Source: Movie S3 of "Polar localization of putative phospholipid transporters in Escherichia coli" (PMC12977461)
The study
The authors examine three large AsmA-superfamily proteins, YhdP, TamB and YdbH, proposed to carry phospholipids from the inner to the outer membrane. They look for interacting partners of YhdP and film fluorescent fusions of the proteins in living cells.

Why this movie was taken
It is the YdbH film in a set with one movie per protein. Otherwise wild-type E. coli MG1655 cells carry a plasmid giving low, leaky expression of YdbH tagged at its N-terminus with sfGFP. Cells grow on an LB 1% agarose pad under an Olympus FV3000 confocal microscope (100x). Left panel: sfGFP-YdbH fluorescence (green). Right panel: the same field in greyscale, apparently transmitted light, showing cell outlines. One frame every 2 min over 110 min; the series were corrected for bleaching, so overall brightness over time should be read with caution. No clock or scale bar is visible in the first and last frames.

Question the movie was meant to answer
Where in the cell is the sfGFP-YdbH signal, and how, if at all, does its distribution change as cells grow and divide?

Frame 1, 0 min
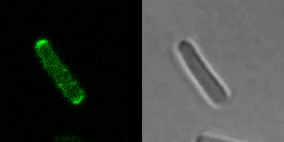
Growing E. coli must enlarge two membranes at once, yet phospholipids are made only at the inner one and have to cross the periplasm to reach the outer. In other work, YhdP, TamB and YdbH are partly redundant for this supply. Each is thought to be anchored in the inner membrane by its N-terminus and to span the periplasm as a long, lipid-lined groove; YdbH pairs with the outer-membrane lipoprotein YnbE. The sfGFP on YdbH's N-terminus should therefore sit on the cytoplasmic side and mark the inner-membrane end of the bridge. The movie asks whether that end stays put or moves to new sites, such as the septum, as the cell grows and divides.

The main cell is a single rod with no visible constriction, so it has not visibly begun to divide. sfGFP-YdbH is enriched as a cap at both poles, more strongly at one, with weaker, grainy signal along the body and no midcell band. The asymmetry may reflect pole age, with the older pole having accumulated more protein, but this cell's history is unknown. Curved polar membrane seen edge-on, or clumped fusion protein made from the plasmid, could also contribute to the caps.

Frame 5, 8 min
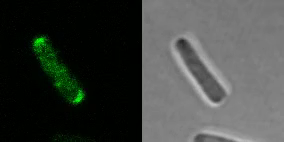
The cell keeps sfGFP-YdbH at both poles through 8 min, while the patch at the initially weaker pole becomes more lopsided. That signal begins as an arc around the pole, shifts toward one shoulder by 4 min, and is a compact patch there at 6 and 8 min. Membrane curvature seen edge-on should light up the pole fairly evenly, so this weakens it as the sole explanation and favours a real local accumulation. The fusion may be regrouping within the polar membrane, but a slight roll or tilt of the cell could look the same. The two poles are now closer in brightness, which makes the pole-age idea less secure.

Along the body, the grains change from frame to frame, so they could be diffusing molecules or simply detection noise. The cell lengthens only marginally, perhaps because it is still adapting to the pad. It shows no clear constriction or midcell band, so division-linked recruitment remains untested.

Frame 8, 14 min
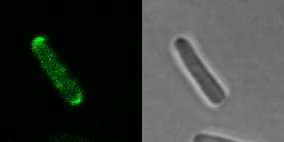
The cell holds sfGFP-YdbH at both poles through 14 min, but the off-centre patch noted earlier is not fixed. It stays on one shoulder at 8 and 10 min, then spreads back toward the tip by 12 to 14 min, while the opposite cap extends a little further down its own flank. The fusion could be drifting within the polar membrane. However, the cell's outline and halo also shift slightly, so a small roll, tilt or focus change could explain both poles at once. Either way, the polar pool is retained while its shape within the cap varies.

One earlier point needs correcting: not all body signal is transient. A faint spot on one side, about two-thirds of the way along the cell, recurs in all four frames, so it is probably a small, slow-moving cluster rather than noise. It is off midcell, and the cell shows little elongation and no clear constriction, so nothing yet links it to division.

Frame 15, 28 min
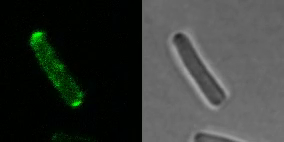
The cell is now growing measurably, lengthening by roughly 8% between 14 and 28 min, while sfGFP-YdbH stays concentrated at both poles. E. coli inserts most new wall along its cylinder and leaves the poles largely inert. The fusion therefore remains on the caps as they are pushed apart, as expected if it is held in old polar membrane; the movie cannot show whether the same molecules remain there.

The two caps behave differently. The stronger one stays broad, whereas at the other the arc breaks into tip and shoulder patches by 20 min, then becomes a compact tip focus with a weaker shoulder from 24 to 28 min. This could be clustering within the cap or a slight cell roll.

The flank spot noted earlier persists, though more diffusely after 20 min. A weak patch on the opposite flank, near midcell, also recurs and is clearest at 28 min. It spans only one side and the outline shows no clear constriction, so it is not yet evidence of septal recruitment.

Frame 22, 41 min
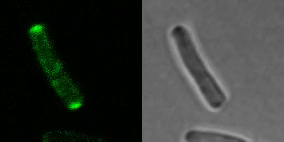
The cell keeps elongating, by roughly 10% over these 13 min, and may now be starting to divide. By 39 to 41 min it has a shallow waist just past midcell, clearest on one flank. Division proteins could be beginning to draw the envelope inward there, but the cell is also bending, which could make a similar notch.

sfGFP-YdbH does not form a band at this waist. The two weak flank patches noted earlier are clearer at 39 to 41 min and lie on either side of it, separated at 41 min by a slightly dimmer gap. If this is an early division site, the fusion is not strongly recruited to it so far.

The polar pools persist. The weaker cap varies between tip and shoulder until 39 min, and both caps look compact at 41 min. That single-frame sharpening could be regrouping or a focus change; either way, sfGFP-YdbH remains concentrated in the existing poles during growth.

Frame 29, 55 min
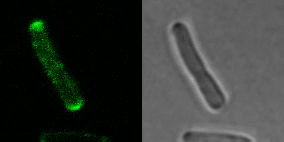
The cell now appears committed to division. The waist seen at 41 min persists and deepens, and by 51 to 55 min it narrows both flanks just past midcell, to about 89% of the cell's width. A bend alone would not pinch both sides, so the division machinery is probably drawing the envelope inward here. Elongation, by contrast, stalls: the cell gains about 5% by 47 min and then stays the same length. The neighbour's visible end also slows its advance, so a shared change in conditions on the pad is a likelier cause than division itself.

sfGFP-YdbH still forms no lasting band at the constriction. The flank patches beside it remain separated by a dim gap until 47 min, then become hard to tell from the grainy body signal, with only a weak patch on one flank at 55 min. At this early stage, YdbH is not visibly concentrated with the division machinery.

Both polar pools persist. Their compact shape was not confined to 41 min, as I suggested, but lasted to 47 min; by 51 min one cap is deeper and the other is again a broad arc. The neighbouring cell's rim signal also sharpens then, consistent with membrane localization, so a focus change probably explains much of this reshaping.

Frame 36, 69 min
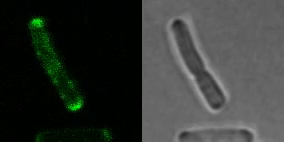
The cell is now well into division, after a pause. Its length and its waist hardly change until about 63 min, as the neighbour's visible end also creeps slowly. Both cells then speed up, and the waist cuts in from 65 to 69 min to about 80% of the cell's width, as expected if septal wall synthesis is driving the envelope inward. The shared pause suggests a change in growth conditions rather than a division checkpoint. The future daughters are still joined, and the light image cannot show whether their cytoplasms are sealed. The waist sits about 40% of the way from one pole, so the daughters will be unequal; the cause is unclear.

sfGFP-YdbH still forms no narrow septal band. At 63 to 65 min, weak patches on both flanks lie just to the longer daughter's side of the waist, with another on the shorter side; by 69 min the former blend into a diffuse zone reaching the constriction, only about 1.2 times the body level. Infolded membrane could account for so small a rise.

Both old poles remain much brighter, and the initially weaker cap now matches the other, which further weakens pole age as an explanation. Along the body, the longer half carries about 1.4 to 1.6 times the signal of the shorter by 65 to 69 min, although the shorter half's cap is not dimmer. The neighbour's ends also stand out by then, so polar enrichment is not peculiar to one cell.

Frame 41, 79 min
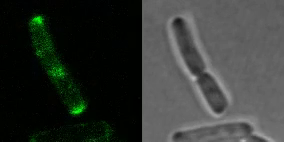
The cell is deep into division, and sfGFP-YdbH is now clearly enriched at the division site for the first time. The septal machinery keeps drawing the envelope inward: the waist narrows from both flanks to a sharp cleft, from about 80% of the cell's width at 69 min to about 65% at 79 min, with blur hiding how narrow the neck really is. The cell lengthens by about 7%, faster than before. The daughters still touch, and whether their cytoplasms are sealed remains unresolved.

The diffuse zone seen at 69 min strengthens from 71 min, reaching about 1.6 times the level of the flanking body at 71 to 73 min, 1.9 times at 75 min and 2.4 times at 77 to 79 min, when it condenses into a compact patch across the cell at the cleft. Any lean toward the longer daughter is too small to resolve. The signal climbs step by step with the deepening waist, well after the first pinch, so YdbH more probably collects in the infolding membrane of the forming new poles than helps start division. Two facing inner membranes would also raise the signal. The old poles remain brighter and do not fade as the site fills, so the fusion is not visibly relocating from them.

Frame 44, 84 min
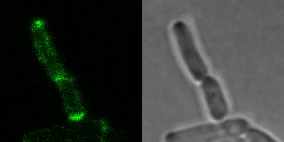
The division site now carries sfGFP-YdbH as a narrow band across the cell, probably on the two inner membranes that become the daughters' new poles. The patch seen at 79 min is still broad at 81 min, then sharpens by 82 min into a slightly forked band and by 84 min into a thinner line, brighter on one flank. A line spanning the width fits a nearly or fully closed septum, though blur from an open ring could look similar.

The band lies on the cleft itself, as expected if it follows the closing envelope. Doubled membrane could supply much of this signal, but it cannot explain the old poles, which remain brighter.

The daughters bend at their junction as the shorter one reaches the neighbour, suggesting a flexible connection under growth pressure. They still touch, so separation is not shown. The neighbour's end also deforms and brightens locally, perhaps through crowding or its own division.

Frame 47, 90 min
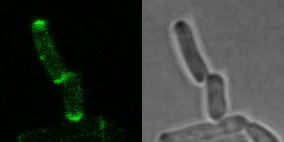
The daughters are now probably separate cells in all but contact, with sfGFP-YdbH lining the longer daughter's new pole and still faint on the shorter daughter's free end. From 86 to 90 min their ends slide sideways past each other and round up, until they meet only at their shoulders. Such an offset would be hard with a broad shared cytoplasm, so the septum is probably sealed and the amidases have probably cut most of the wall joining the sisters. The shorter daughter also swings round against the neighbour, so growth pressure may be driving the slide.

The fusion follows this remodelling. The line seen at 84 min breaks into patches at 86 min, so it was not a steady endpoint, then re-forms as an S-shaped band from 88 to 90 min. The bright part of that band extends mainly along the longer daughter's new end; the shorter daughter's shoulder is only about half as bright at 90 min. It stays bright on the longer daughter's exposed edge, where no sister membrane faces it, so doubled membrane alone is now a weaker explanation; edge-on curvature could still add signal. The old poles keep their caps, and a flank spot recurs on the longer daughter at 88 to 90 min.

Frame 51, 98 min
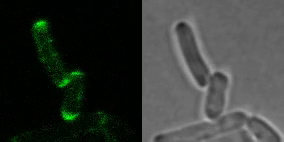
The daughters now behave as separate cells, and each keeps its own cap of sfGFP-YdbH at the new pole. They slide further past each other, so more of each new pole faces open space. At 90 min the bright edge was mainly the longer daughter's; the shorter daughter's free shoulder brightens sharply by 92 to 94 min, within one or two frames, as that cell tilts. Such a quick rise could be fusion spreading around the pole or a change in how the pole is viewed. By 96 to 98 min the S-shaped band is dividing into two arcs, one on each tip, with signal between them falling to about half or less of either peak. The shorter daughter's arc has no sister membrane against it, so doubled membrane cannot be the whole explanation. The fusion is probably retained as septal membrane becomes polar membrane. The longer daughter's arc now approaches the old caps in brightness, and the shorter's reaches roughly three-quarters of them.

Both daughters lengthen by only about 3 to 4%, while the shorter one tilts by roughly 20 degrees and kinks, probably squeezed between its sister and the neighbour. A weak patch on its flank near the kink recurs from 94 to 98 min, but it spans one side only, so it probably reflects bent membrane or a small cluster rather than a new division site.

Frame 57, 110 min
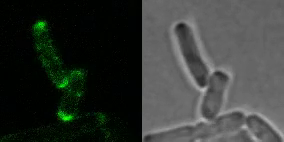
Both daughters retain sfGFP-YdbH at old and new poles for the rest of the movie, so the septal signal outlasts division and becomes polar, consistent with retention in membrane. From 100 to 108 min the new-pole signal is two separate arcs, a bright one on the longer daughter's tip and another on the shorter daughter's free end, with a gap between them at about 40% of their brightness. Each new pole therefore carries its own pool, rather than the two sharing one septal band. At 110 min the longer daughter keeps a compact patch, while the shorter's arc becomes broader and clearly weaker. That last change rests on one frame, so it could be redistribution, tilt or focus.

Both daughters grow slowly, by about 1 to 2% in the longer and 4% in the shorter, while the neighbour's far end keeps advancing, so crowding may be holding the shorter daughter at its tilt. Its flank spot near the kink recurs from 106 to 110 min, but still on one side, so a new division site is not shown. Overall, YdbH's inner-membrane end appears mainly polar and joins the division site only as constriction deepens. Where it moves lipid, or whether clumped fusion contributes, remains untested.

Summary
E. coli makes phospholipids at its inner membrane, and YdbH is proposed to help carry them across the periplasm to the outer membrane. The sfGFP tag marks YdbH's N-terminal end, expected at the inner membrane. At 0 min the undivided cell holds the fusion mainly in two polar caps, with weaker, grainy signal along its body. The caps change shape but persist as the cell lengthens, gradually from about 6 min to 47 min. A shallow waist appears at 39–41 min and pinches both flanks by 51–55 min. Elongation and constriction then pause until about 63 min, when the neighbour also grows slowly, so conditions on the pad may have changed. From 65 min the waist cuts in, and sfGFP-YdbH rises with it: it exceeds the body clearly from 71 min, reaches about 2.4 times the body level at 77–79 min and forms a band by 82–84 min. From 86 to 98 min the daughters slide past each other, and the band divides into one arc on each new pole. At 110 min both retain old-pole caps and new-pole signal, weaker and broader in the shorter daughter.

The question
The movie answers partly. sfGFP-YdbH is enriched at the cell poles, with weaker signal along the body (0, 28 and 69 min). It shows no lasting band early in constriction, gathers at the division site as the waist deepens (71–84 min), and remains at the new poles afterwards (90–110 min). The old caps persist throughout. In the same study's DedD film, a septal protein marks the site as paired spots when little or no constriction is visible, and its cell ends are only about 1.2–1.6 times as bright as the body, against roughly 2–4 times here. Edge-on membrane alone is therefore unlikely to explain YdbH's caps. Only one division is followed in full, low plasmid expression may not match native YdbH, and localization does not show where lipid moves.

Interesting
1. The fusion gathers 15–20 min after both flanks pinch, but much of that gap is the shared pause; measured by shape, it rises once the waist is below about 80% of the cell's width. In other work, FtsN arrives at about the onset of constriction (PMC9426451). YdbH may serve late envelope closure or simply be trapped in forming poles. Imaging chromosomal sfGFP-YdbH with FtsZ, FtsN and a uniform inner-membrane marker would separate these possibilities.

2. The longer daughter's far pole is dark in transmitted light and carries a bright cap, but the other old pole is bright without being as dark, and the shorter daughter's dark new pole is only weakly labelled at 110 min. Clumped fusion could contribute: in other work, protein aggregates settle at poles and midcell, where the nucleoid leaves room (PMC3636022). My confidence is low. Photobleaching recovery, an IbpA aggregate reporter and a functional complementation test would help.

3. The cell divides about 40% of the way from one pole, and the longer half's body becomes about 1.5 times as bright as the shorter's before separation, though their old caps stay similar. Unequal division is fairly clear; unequal inheritance is tentative, because tilt could dim one half. Z-stacks of many lineages with known pole age, with and without the plasmid, would test both.

